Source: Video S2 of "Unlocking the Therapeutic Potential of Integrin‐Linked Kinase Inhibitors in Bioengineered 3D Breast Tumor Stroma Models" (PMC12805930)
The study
The authors build collagen tumoroids, a central mass of human breast cancer cells inside a stromal compartment, and test the ILK inhibitor OSU-T315 (10 µM, 48 h).

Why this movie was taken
It follows oxygen in MDA-MB-231 tumoroids with a metastatic lung-type stroma (human lung fibroblasts plus endothelial cells; in S1, mesenchymal stromal cells plus endothelial cells). Luminescent sensor foils in a 24-well plate are imaged from which 2D oxygen maps are made; cells are not seen. Pseudocolour gives O2 as % air saturation: dark blue 0, through cyan, green and yellow, to dark red 100. Top row: Control (untreated); bottom row: ILKI. Three round fields per row, probably replicate wells (n = 3). Recorded hourly over 24 h at 37°C; no clock or spatial scale; exact timing relative to drug removal is not stated. The opening frame is black apart from a label and the colour scale.

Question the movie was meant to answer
How is oxygen distributed in each field over time, and does it differ between control and treated tumoroids?

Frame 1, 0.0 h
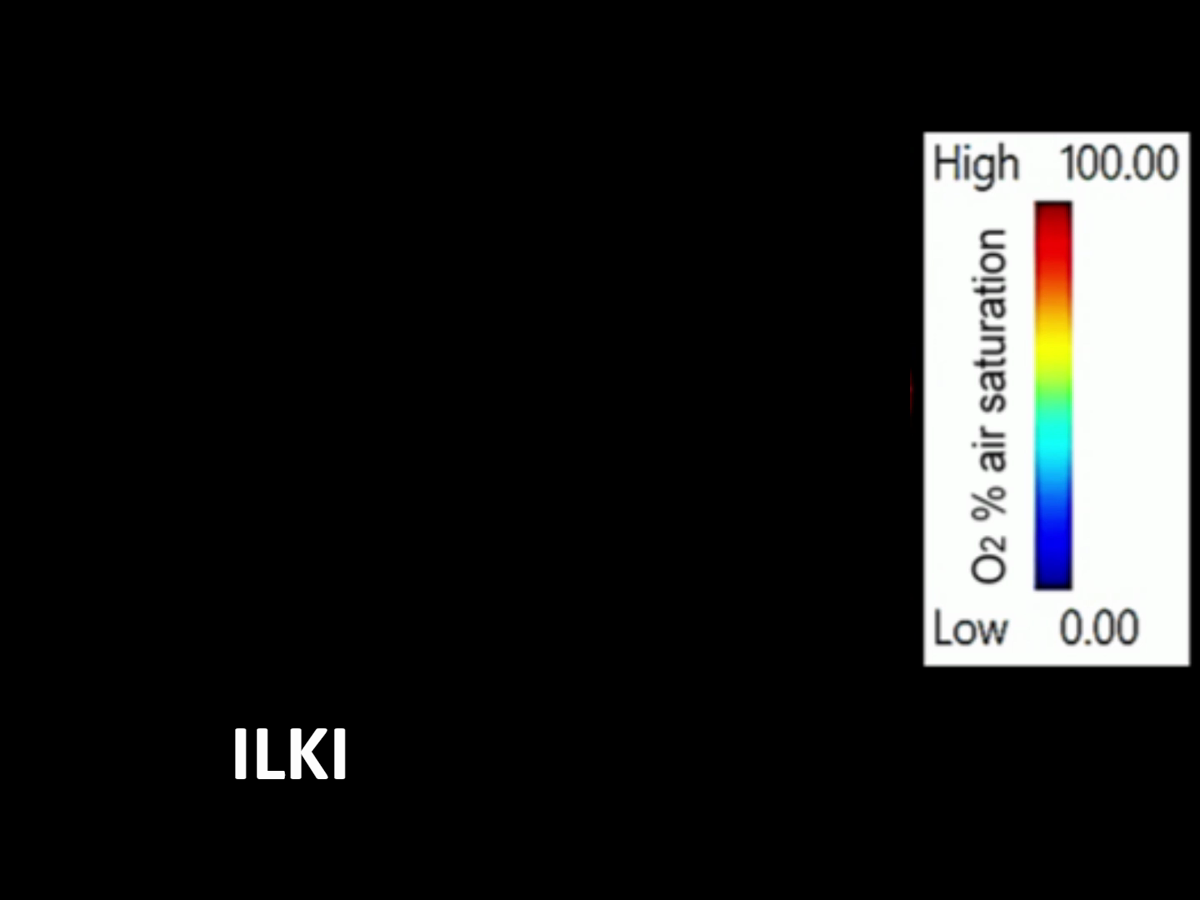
Each tumoroid is a small tissue competing for oxygen: a dense mass of MDA-MB-231 breast cancer cells in collagen, surrounded by endothelial cells and, if the file is S2 as captioned, lung fibroblasts. With no perfused blood supply, oxygen has to diffuse in from the air through medium and gel, while mitochondria in cancer and stromal cells consume it at cytochrome c oxidase. Local oxygen therefore reports the balance between diffusive supply and respiration, and is expected to be lowest where respiring cells are packed deepest or most densely.

ILK sits at integrin adhesions with PINCH and parvin, coupling collagen-bound integrins to actin. In other work, it supports survival signalling through Akt, although whether it is itself an active kinase is disputed. If OSU-T315 kills cells or slows their respiration, treated tumoroids should leave more oxygen unused. Oxygen alone could not separate those two causes, or say whether cancer or stromal cells were responsible.

The tissue's state cannot be read yet, because no oxygen map is present in either condition. The black field is missing data rather than anoxia, which the scale would show as its lowest value. The starting oxygen level and any treatment difference remain open.

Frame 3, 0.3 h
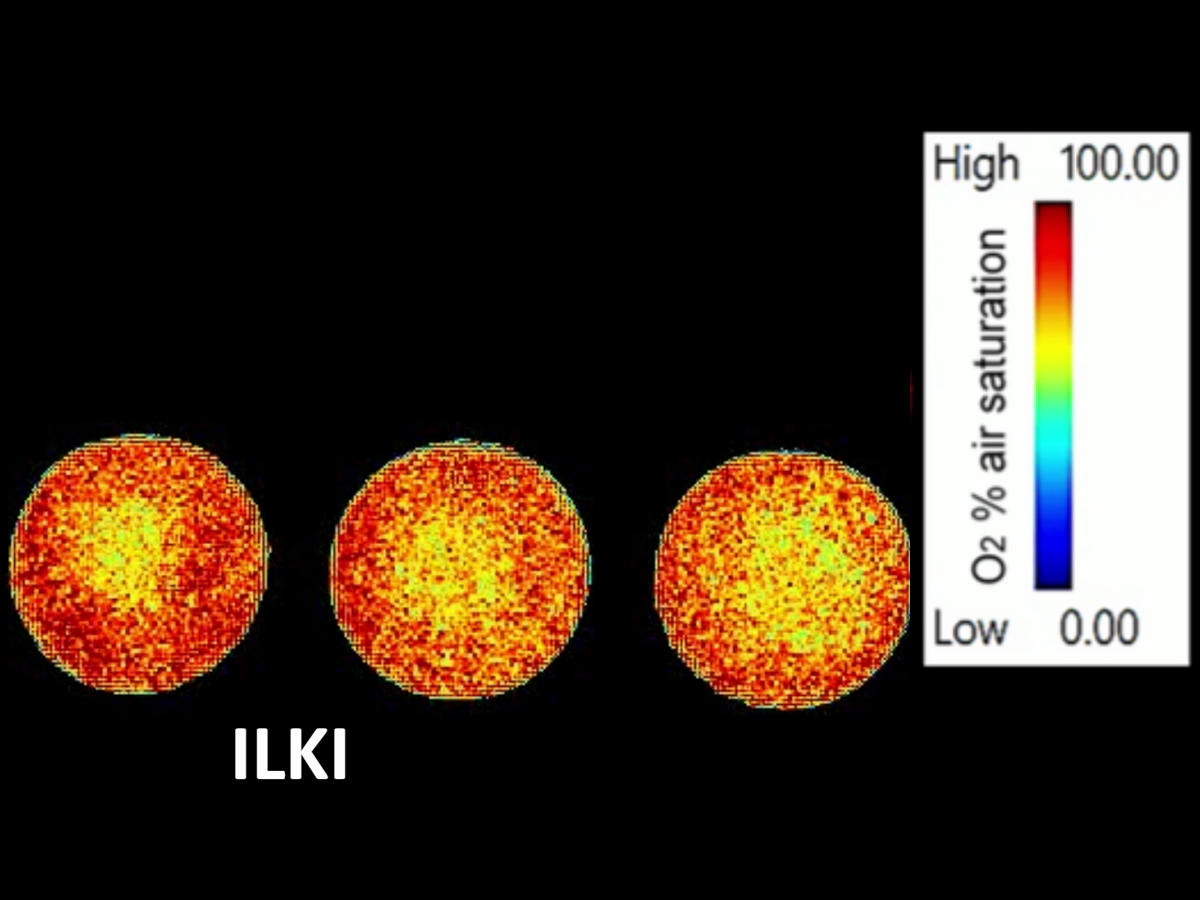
The drug-treated tumoroids are still drawing down oxygen, mostly in the middle, while supply keeps the whole tissue well oxygenated. These are the first treated maps, so their appearance is not a rise in oxygen. In all three fields the centre reads roughly 60-65% air saturation and the surroundings about 75-95%, with the third showing the broadest and slightly deepest dip.

This pattern fits a central mass of MDA-MB-231 cells respiring faster per volume than the sparser stroma, so at least some cells probably survived OSU-T315 with working mitochondria. Cells are not seen, however, and easier oxygen entry near the well edge could add to the gradient. The grain between neighbouring pixels is sensor noise, not cell-to-cell differences.

If imaging began soon after handling in air, the gradient may still be forming. With no control maps yet, whether this mild depletion reflects drug action remains unknown.

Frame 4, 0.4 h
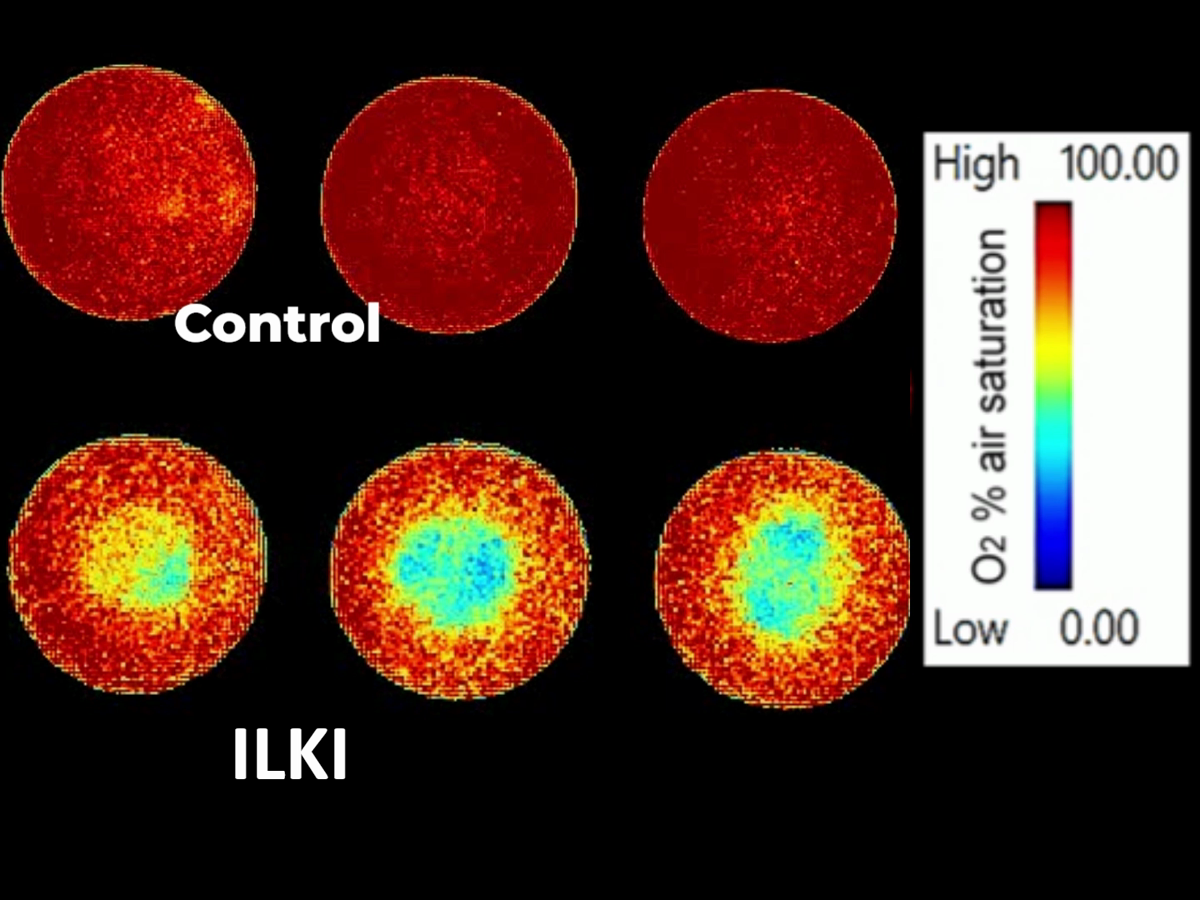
The treated tumoroids are now using oxygen in their cores faster than diffusion replaces it. Central oxygen falls to about 50-60% air saturation in the first, with a lower patch to one side, and to roughly 30-45% in the other two, while the surroundings rise by about 4-6 points to an average near 90%. Opposite changes in core and surroundings cannot come from one uniform sensor shift. They support a respiring central cancer mass and weaken the well-edge explanation, while the outer rise probably reflects warming or settling after handling. They also strengthen the case that many cells still respire after OSU-T315. The uneven low patches probably reflect uneven cell density or respiration.

The controls, mapped for the first time, read about 90-100%, with only slight depletion toward one side of the first. Taken at face value, this is opposite to the expected oxygen sparing by the drug. However, the treated maps also began well oxygenated, so the controls may simply be at an earlier stage of drawdown if the two rows are not synchronised. Recordings were hourly, so the frame-derived interval cannot give a consumption rate.

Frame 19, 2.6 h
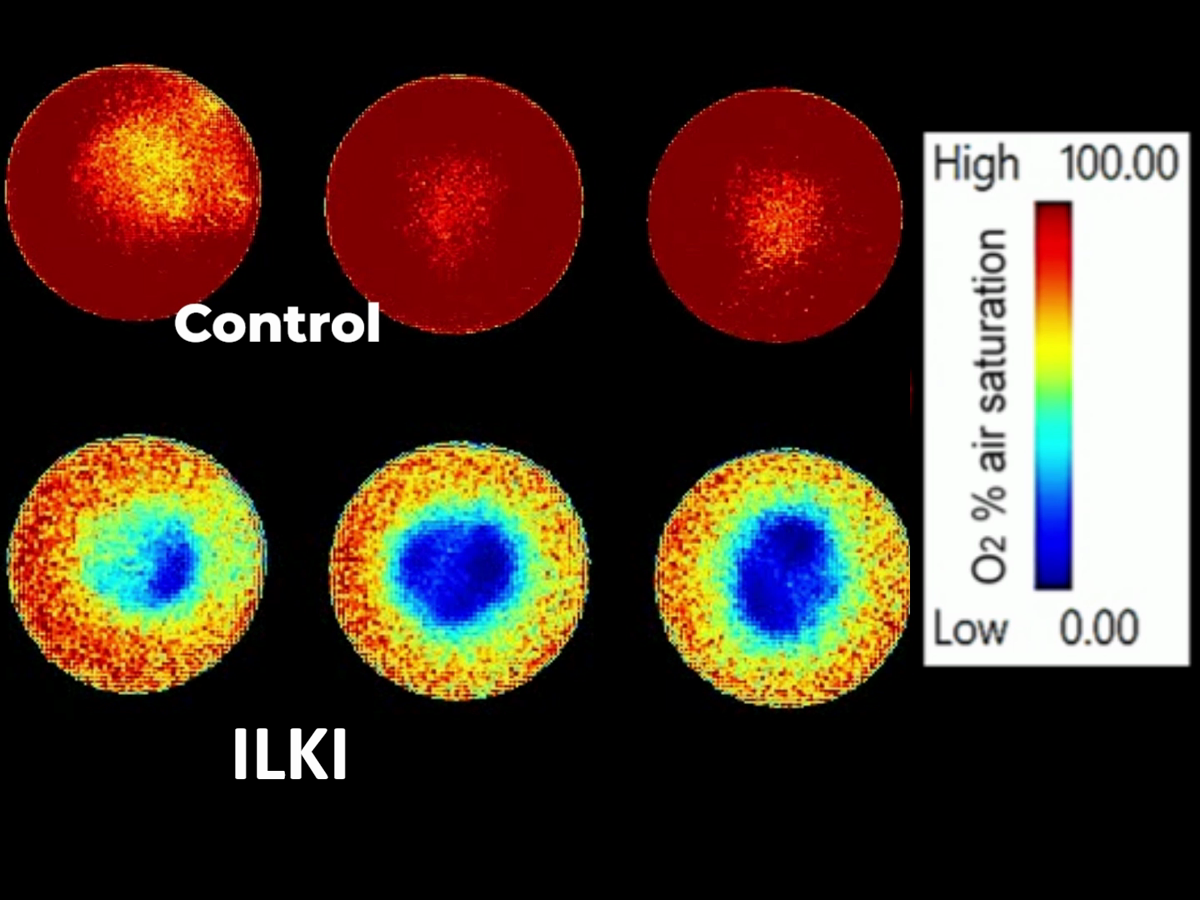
The treated tumoroids keep drawing oxygen faster than diffusion replaces it, and two cores are now nearly anoxic at roughly 0-15% air saturation. The first core stays milder, about 35-45%, with one patch near 10%. These minima deepen where the earlier low patches lay, suggesting stable clusters of dense or highly respiring cells. Cytochrome c oxidase binds oxygen tightly enough to keep consuming it down to very low levels. The surrounding zone also falls, to about 60-80%, through stromal respiration, oxygen draining into the core, or both.

Controls now form a dip too, to about 65-75% off-centre in the first and 80-90% centrally in the others, so their cells are also respiring. Their surroundings sit at the scale's ceiling, which could hide higher values.

The gap has widened against the expected sparing, but the treated maps advanced twice while the controls advanced once, so the rows may not be synchronised. Differences in cell number, gel thickness or sensor calibration could also contribute.

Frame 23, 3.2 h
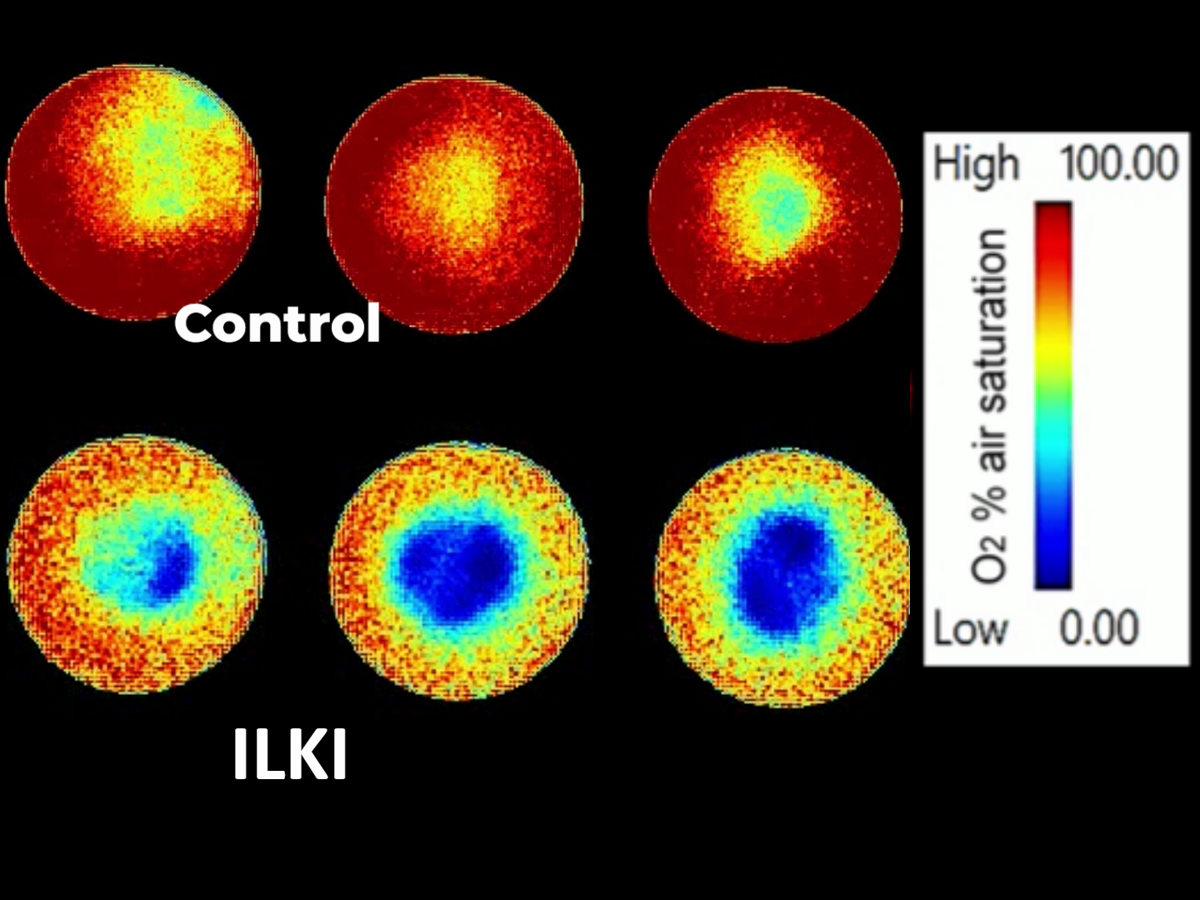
The control tumoroids are now consuming oxygen faster than diffusion replaces it, following the course the treated ones showed earlier. Depletion deepens to roughly 55-60% air saturation in the first, 60-70% in the second and 45-50% in the third. The zone around each dip falls too, as cells draw oxygen down a lengthening gradient, though much of the outer stroma stays near the ceiling. The third has the most compact minimum, which fits a dense central cancer mass. The first is lowest, near 45%, in a patch by the well wall that was already slightly depleted when the controls first appeared, so a fixed group of cells or thicker gel there may add to the demand.

The treated maps are identical even in their grain, so they are probably a held measurement rather than evidence of a supply-demand balance. This strengthens the case that the rows are not synchronised: the wider gap noted at 2.6 h may partly reflect display timing, and cannot be credited to ILK inhibition.

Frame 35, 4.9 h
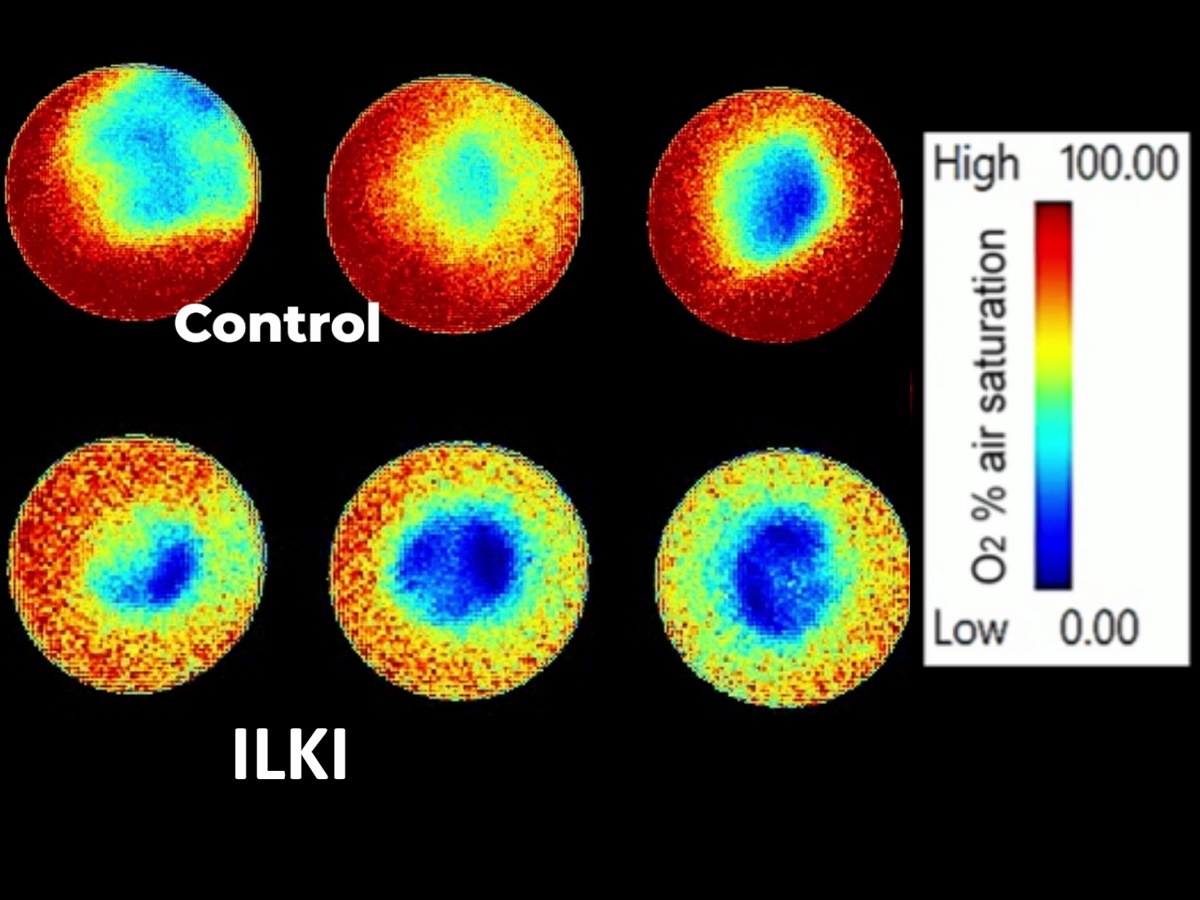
Control tumoroids are still respiring faster than oxygen is resupplied, and now approach the depletion seen earlier after OSU-T315. Their minima fall to about 30-35% air saturation in the first (near 20% by the wall), 45-50% in the second and 10-15% in the third, while much outer stroma stays near the ceiling.

The treated tumoroids first deplete further, then parts of their cores regain a little oxygen. The second and third rise locally from about 5-10% to 15-25%, leaving separate low patches, and the first's depleted zone shrinks. Since the third's surroundings are lower than at 3.2 h, reduced respiration inside its core is more likely than better supply from outside. Hypoxia-induced suppression of respiration, cell death or delayed drug action could explain this, but one small reversal cannot distinguish them.

The treated maps updated twice and the controls once, so the comparison remains unsynchronised.

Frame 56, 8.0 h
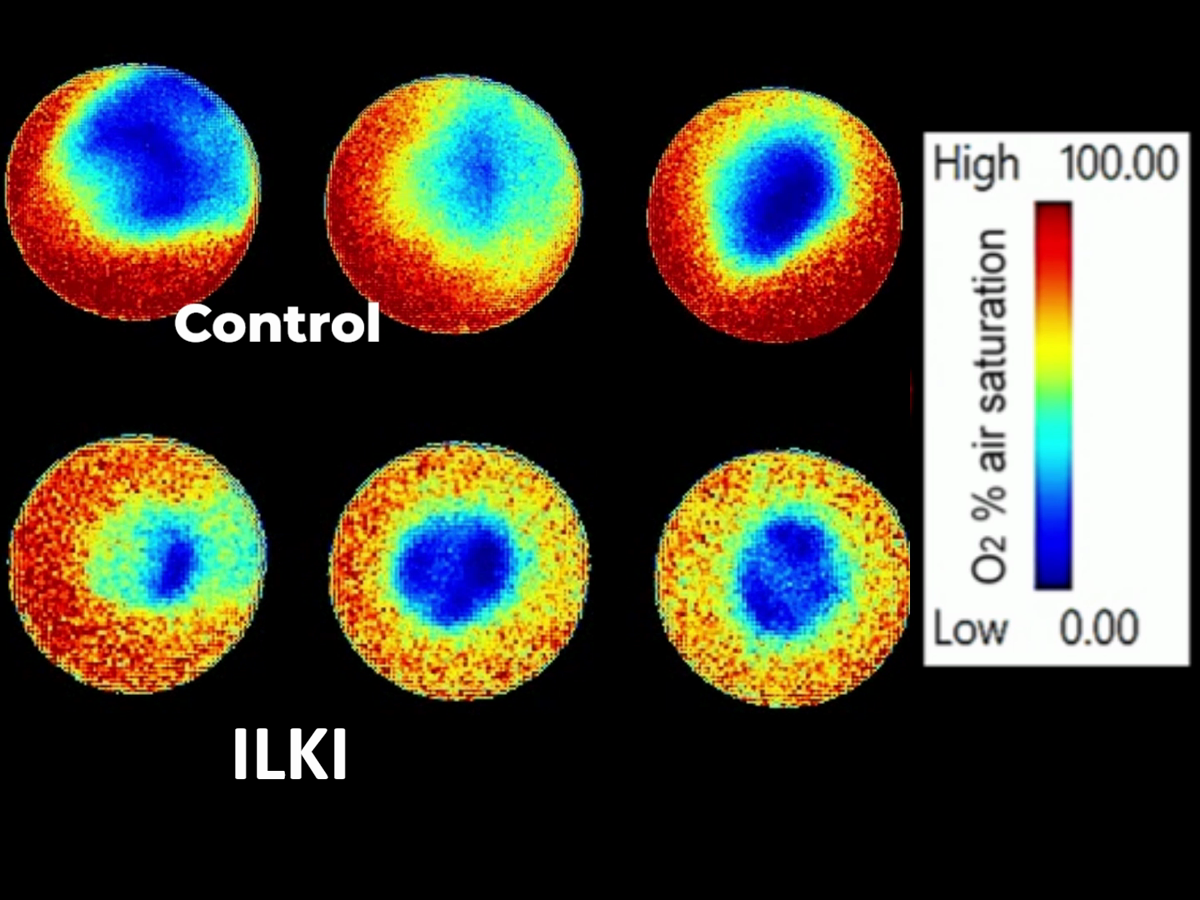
Untreated cells are still consuming oxygen faster than diffusion replaces it, and two controls now contain severely hypoxic zones. Oxygen falls to about 5-15% air saturation across a broad area of the first, 20-30% in the second's centre and 0-5% in the third's core, with depletion spreading into the surrounding zone.

The treated tumoroids instead fluctuate around a rough balance. Oxygen rises together in all three cores, by about 6 points in the first two and 13 in the third, whose depletion shrinks to a narrow crescent, then falls in all three at the next recording, to an average near 15-20% across the second and third cores. This renewed drawdown argues against the 4.9 h reversal having been lasting respiratory loss or widespread cell death. The shared timing, and the rise in the third's surroundings, weaken my earlier preference for reduced core respiration and favour a common disturbance of mixing, temperature or sensor readout.

Controls now match or exceed treated depletion in two wells. The treated row has shown eight maps and the controls five, but even at the fifth map of each row the second and third treated cores had more severe hypoxia than the corresponding controls. Unequal updating alone therefore does not explain the early gap; the controls' higher starting oxygen could contribute. No consistent ILKI effect is established.

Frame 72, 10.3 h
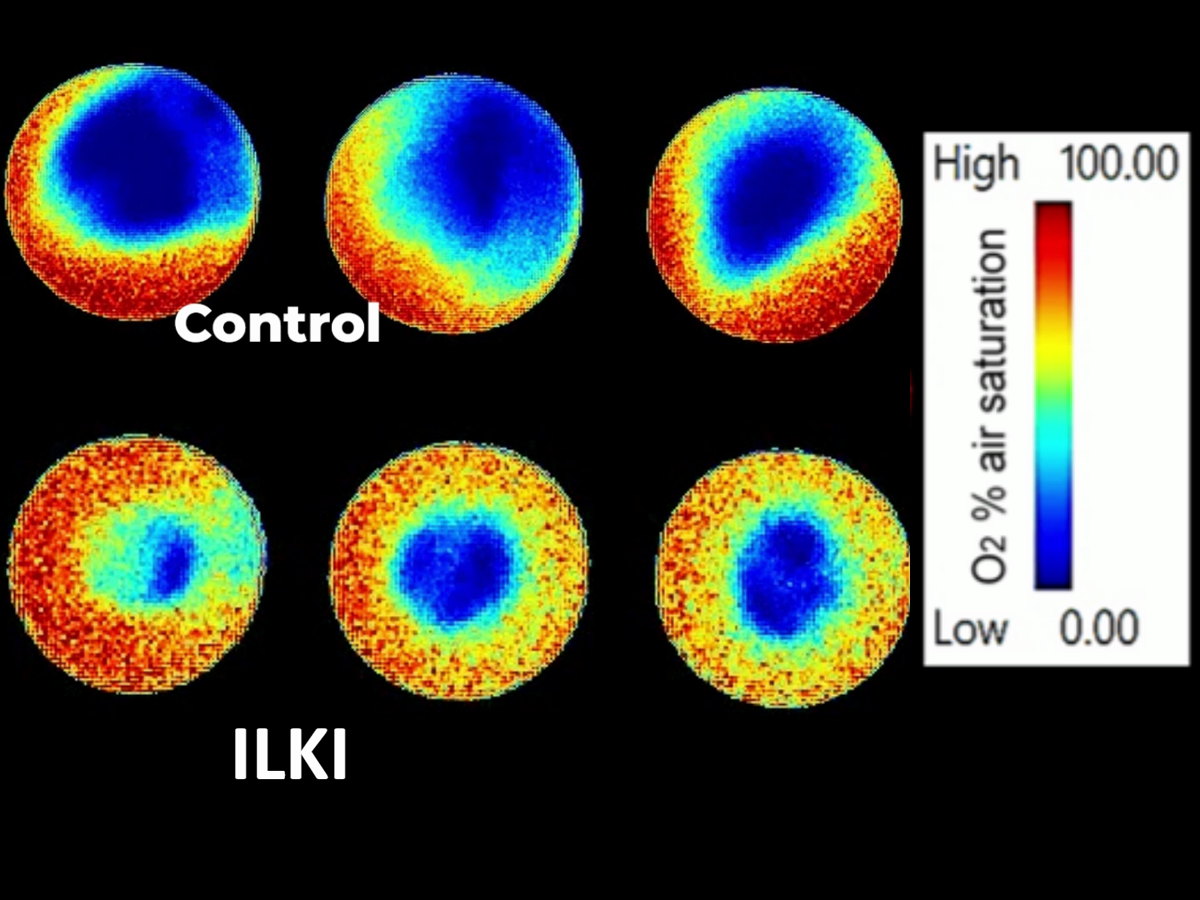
The untreated tumoroids are still consuming oxygen faster than it is resupplied, while the OSU-T315-treated ones hold near a steady state. In two map updates, the first and third control cores reach about 0-5% air saturation and their near-anoxic zones widen. The second falls to roughly 5%, with severe hypoxia extending to the well wall. Once a core is nearly exhausted, its respiration is limited by supply, so further demand appears as outward spread. Stroma on the far side also leaves the ceiling.

Treated cores stay about 5-15% with nearly fixed outlines, and only small fluctuations. Cells must still be respiring there to maintain those gradients.

Control depletion is now broader than treated depletion in all three wells, and a treated plateau makes display timing a weaker explanation. Lower total respiration or fewer living cells after ILK inhibition would fit. However, treated stroma is no better oxygenated than the controls' far side, and differences in core position, gel thickness or sensor calibration could also contribute.

